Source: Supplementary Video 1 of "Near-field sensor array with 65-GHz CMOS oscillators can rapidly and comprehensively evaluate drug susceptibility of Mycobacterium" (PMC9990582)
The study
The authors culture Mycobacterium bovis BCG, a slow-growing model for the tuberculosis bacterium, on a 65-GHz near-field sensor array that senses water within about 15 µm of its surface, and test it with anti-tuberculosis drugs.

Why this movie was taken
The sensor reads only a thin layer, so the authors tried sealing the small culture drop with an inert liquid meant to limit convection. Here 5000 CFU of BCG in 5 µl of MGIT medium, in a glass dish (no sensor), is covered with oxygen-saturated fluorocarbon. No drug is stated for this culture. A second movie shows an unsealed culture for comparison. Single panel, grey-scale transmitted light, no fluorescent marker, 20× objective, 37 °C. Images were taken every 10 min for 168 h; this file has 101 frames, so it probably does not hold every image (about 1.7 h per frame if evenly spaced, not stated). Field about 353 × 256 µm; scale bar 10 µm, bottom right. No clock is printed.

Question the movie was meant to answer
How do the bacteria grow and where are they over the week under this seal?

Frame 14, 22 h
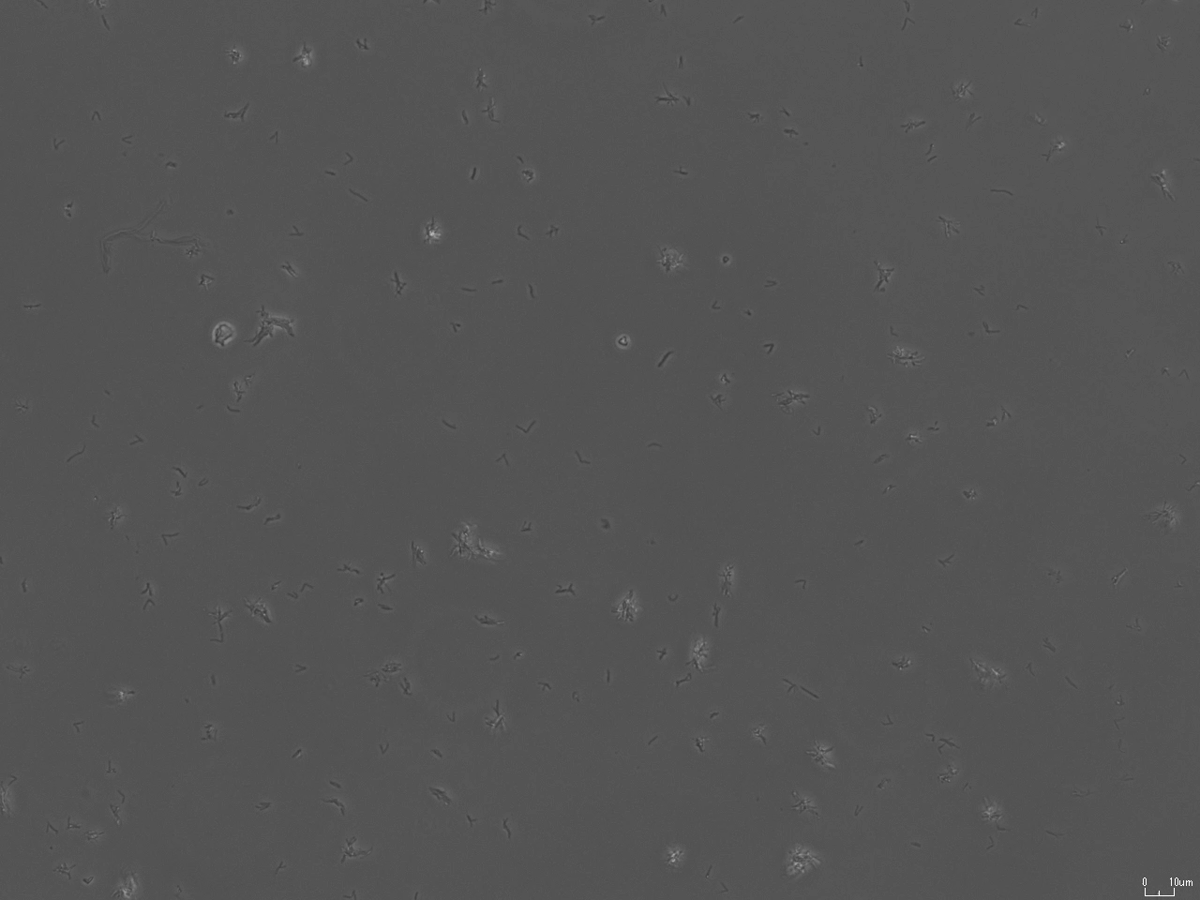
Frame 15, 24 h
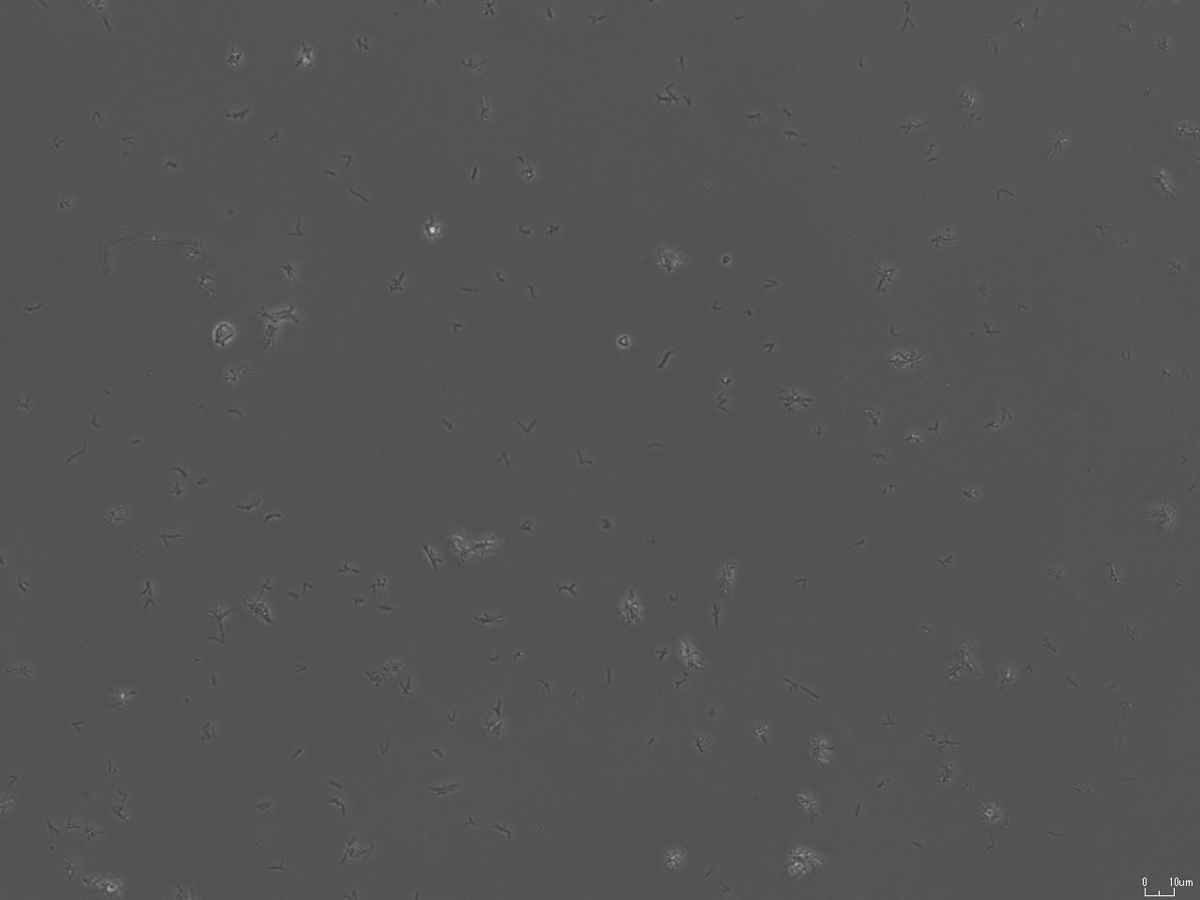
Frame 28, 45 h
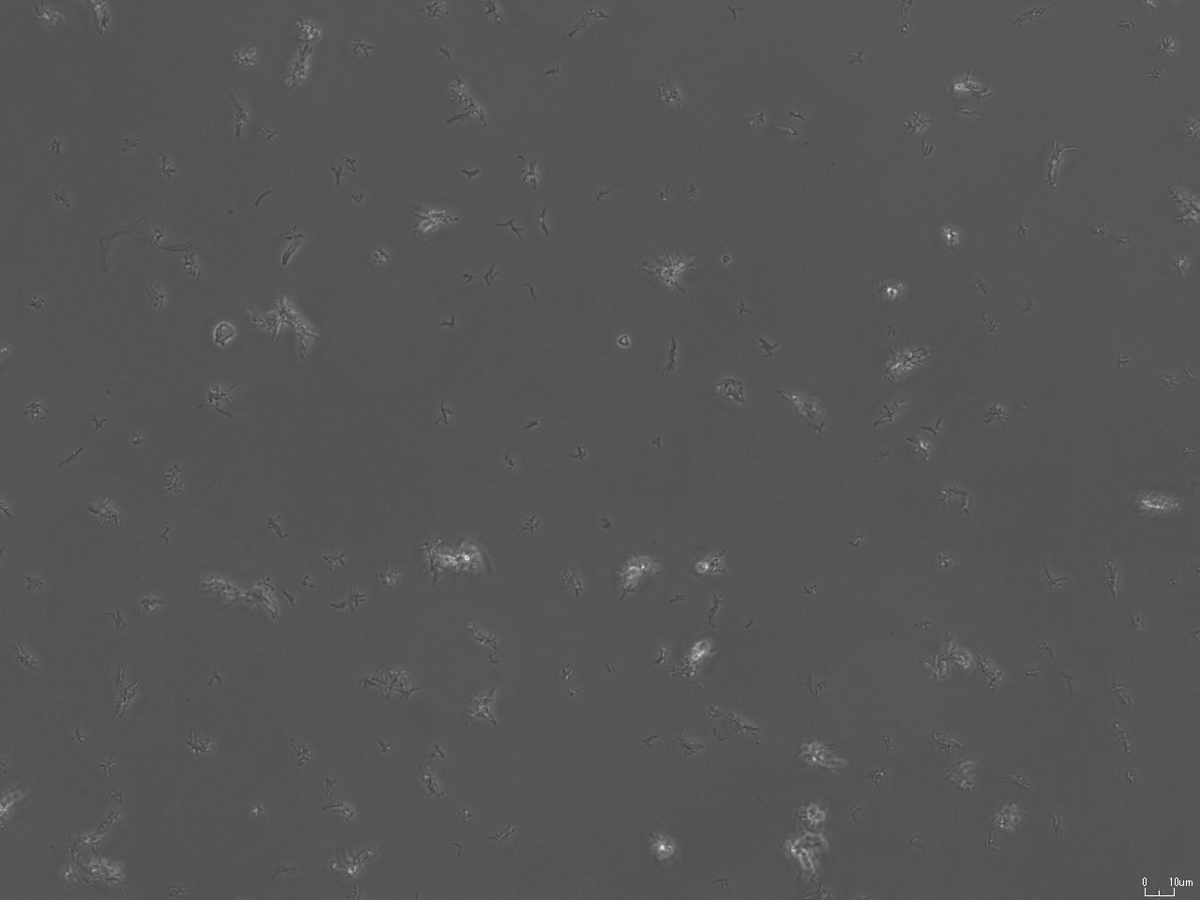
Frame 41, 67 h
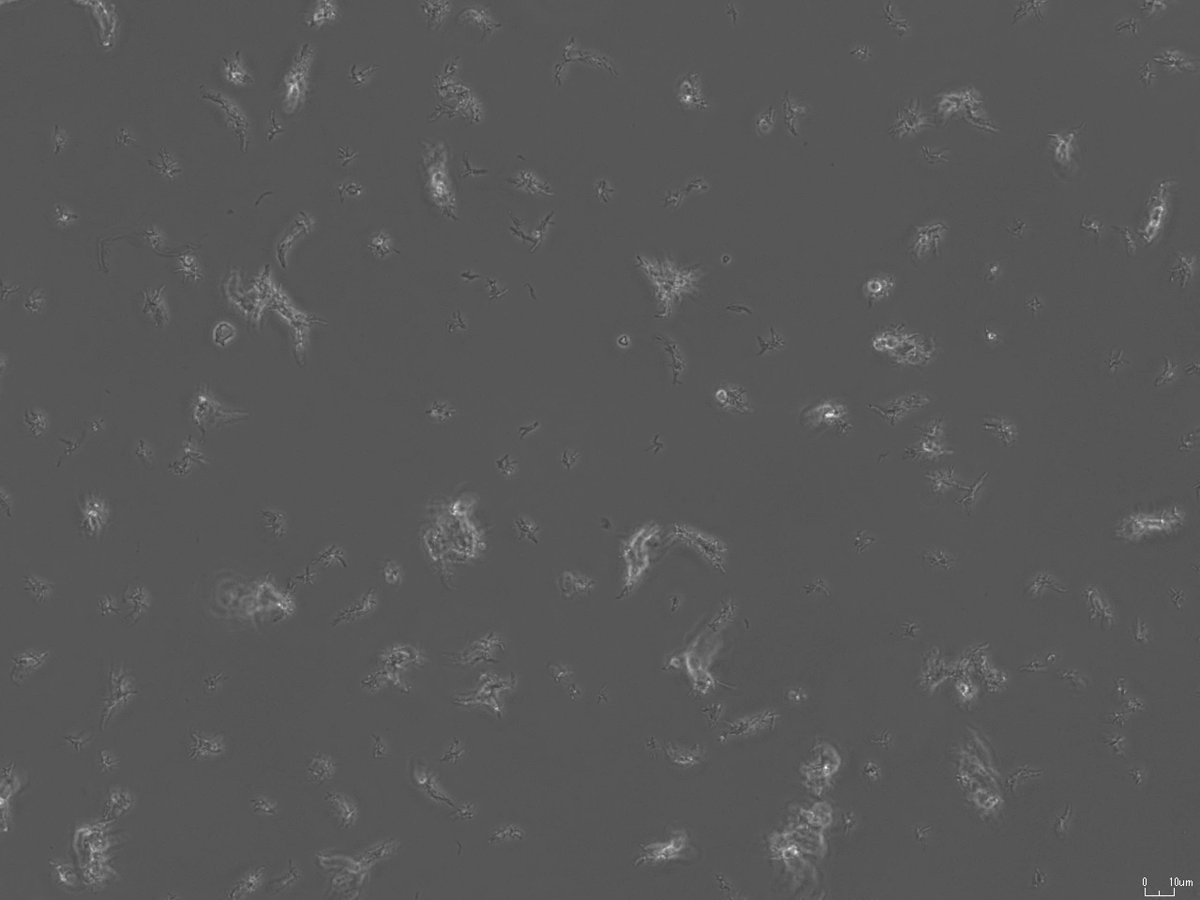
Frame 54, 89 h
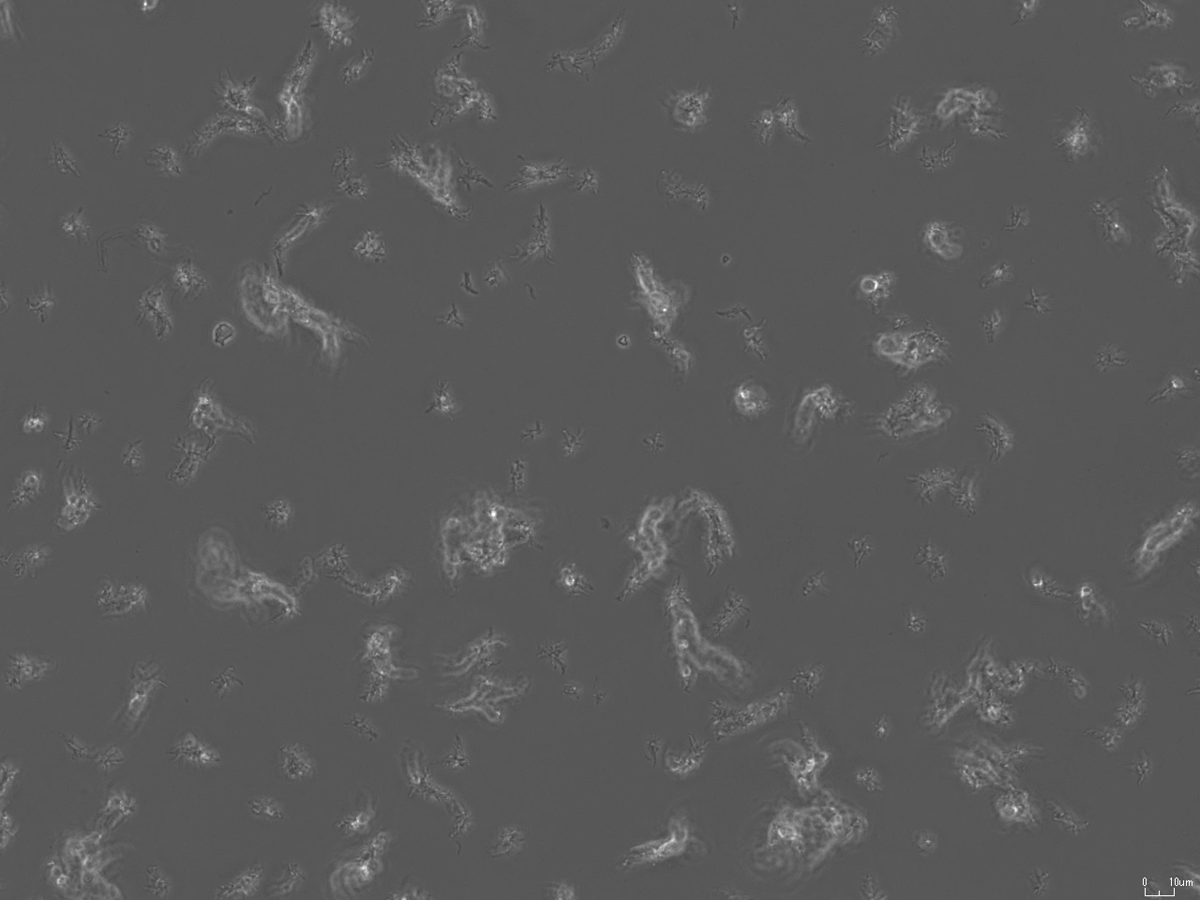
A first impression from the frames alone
A colony seems to rear upright and then fall flat, which may reveal a height above the sensor's 15 µm range. Seen: the clump is elongated at 42 h, becomes a short bright knot at 45-47 h, and lies as a band very roughly 25 µm long at 52 h. Established: BCG cannot grow that much in 5-10 h. Inference: the bundle stood up and then toppled. If so, its length after falling approximates its earlier height, possibly more than 15 µm. The single focal plane otherwise gives no height, so toppling could serve as an accidental ruler for whether biomass leaves the sensed layer. The notes record the opening, but not the earlier flat state or the height estimate.

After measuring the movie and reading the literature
Bacterial cord lifts one end, then leans over
In a sealed, still culture, a small rope of the BCG vaccine bacterium appears to stay anchored at one end while the other end lifts off the glass, swings round and leans down again, but its height was never measured and it is not shown to pass the sensor's 15-micrometre reach.

Two needed tests cannot be run here: there is no z-stack, so height is inferred, and no sensor in this dish, so no signal can be matched. The automatic test for a cord that shortens, brightens and recovers found only 2 of 49 clumps in the sealed movie, 0 of 25 in the unsealed one, and missed the target because it overlaps a neighbour. The claim is therefore narrow: one target, one clear isolated repeat, and one further automatic hit.

BCG grows in cords, stiff sticky bundles of rods. In the target, sharp dark cells stay in focus at one end while the other end is a bright loop, already out of focus at 42 h. Projected length drops from 17.6 to 13.7 µm, the axis swings about 65° and returns, and length is back to 17-18 µm by 49-52 h. Window signal rises 12-18% meanwhile. Nearby cells stay sharp and frames are registered to 0.1 px, so a focus or stage artefact is unlikely. The tip is still blurred at 52 h, so it leaned rather than fell flat.

The isolated clump shortens from 16.9 to 11.0 µm, stays compact for about 5-7 h, and reopens to 18.2 µm while its bright signal climbs smoothly; its absolute signal dips about 14% and recovers. By eye, about 10 of 25 clumps show a raised, ring-like or blurred end at some time, but several simply stay raised.

The proposed ruler fails. The base never left the glass, and the length of about 25 µm includes a neighbouring chain; used anyway, it would give 20.5 µm. Cleaner lengths give about 9-11 µm for the target and 11.5-14.5 µm for the repeat, whose chance of passing 15 µm reaches 40% on the least favourable length.

The paper calls the sealed bacteria stable in position and gives no height. Fig. 1C skips the event. The Fig. 1D slice at 48 h crosses this clump and plots the event without remark.

The nearest opened paper treats Mtb cords as mechanical 3D structures; another shows growth and adhesion pushing rods out of plane. What is left is a small example of familiar mechanics: a BCG cord end that lifts and returns in still liquid. Cause is untested, and a keyword-limited search makes absence weak evidence.

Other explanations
1. Compaction or folding, then unfolding, without standing up. For: length alone fits; a low loop could also defocus. Against: defocused end with neighbours sharp, base stays in place. About 13%.
2. In-plane rotation only. For: axis swings about 65°. Against: does not explain shortening, brightening and blur. About 4%.
3. Focus or stage drift. Against: shifts at most 0.1 px, nearby cells sharp. Under 2%.
4. Fusion with a neighbour mistaken for falling. Real from f33 and inflates the 25 µm length, but length recovers by f30-32 and the isolated repeat has no neighbour.
5. Causes (growth strain, residual flow, disturbance of the dish): none tested. Blurred swinging cords in the unsealed movie suggest, by eye only, that the seal is not required.

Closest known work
Nearest opened: PMC10642369 (by keyword), Mtb cords as mechanical, biofilm-like 3D structures, with time-lapse and 3D imaging mostly in lung-on-chip and mouse tissue. Same: cords are ordered, three-dimensional bundles. What is left as new: an anchored BCG cord end leaving and returning towards the glass in still liquid, in a handful of events.
PMC5856753 (by keyword): E. coli and P. aeruginosa; adhesion and growth stress cause buckling and a 2D-to-3D change. Differs: single cells under gel.
PMC12065818 (by keyword): BCG in chambers 1 µm high; differs: confinement leaves no room to lift.
PMC7263823 (by keyword): Mtb on agar, projected area; no lifting in the passages returned.
Abstracts only: PMC7851154 (BCG corded biofilm); PMC8599862 and PMC6453567 (Vibrio reorientation and delamination).

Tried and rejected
First census: 39 of 43 hits were contractions, many from broken segmentation, so dropped for a check, which requires recovery and similar signal but misses the target. Length without a fixed window jumped at merges. Dark-pixel base tracking was too sparse. Height from defocus-ring size dropped: no z calibration. The claim of repeated lifting in cords generally, and any comparison of sealed with unsealed rates, were dropped after a check.

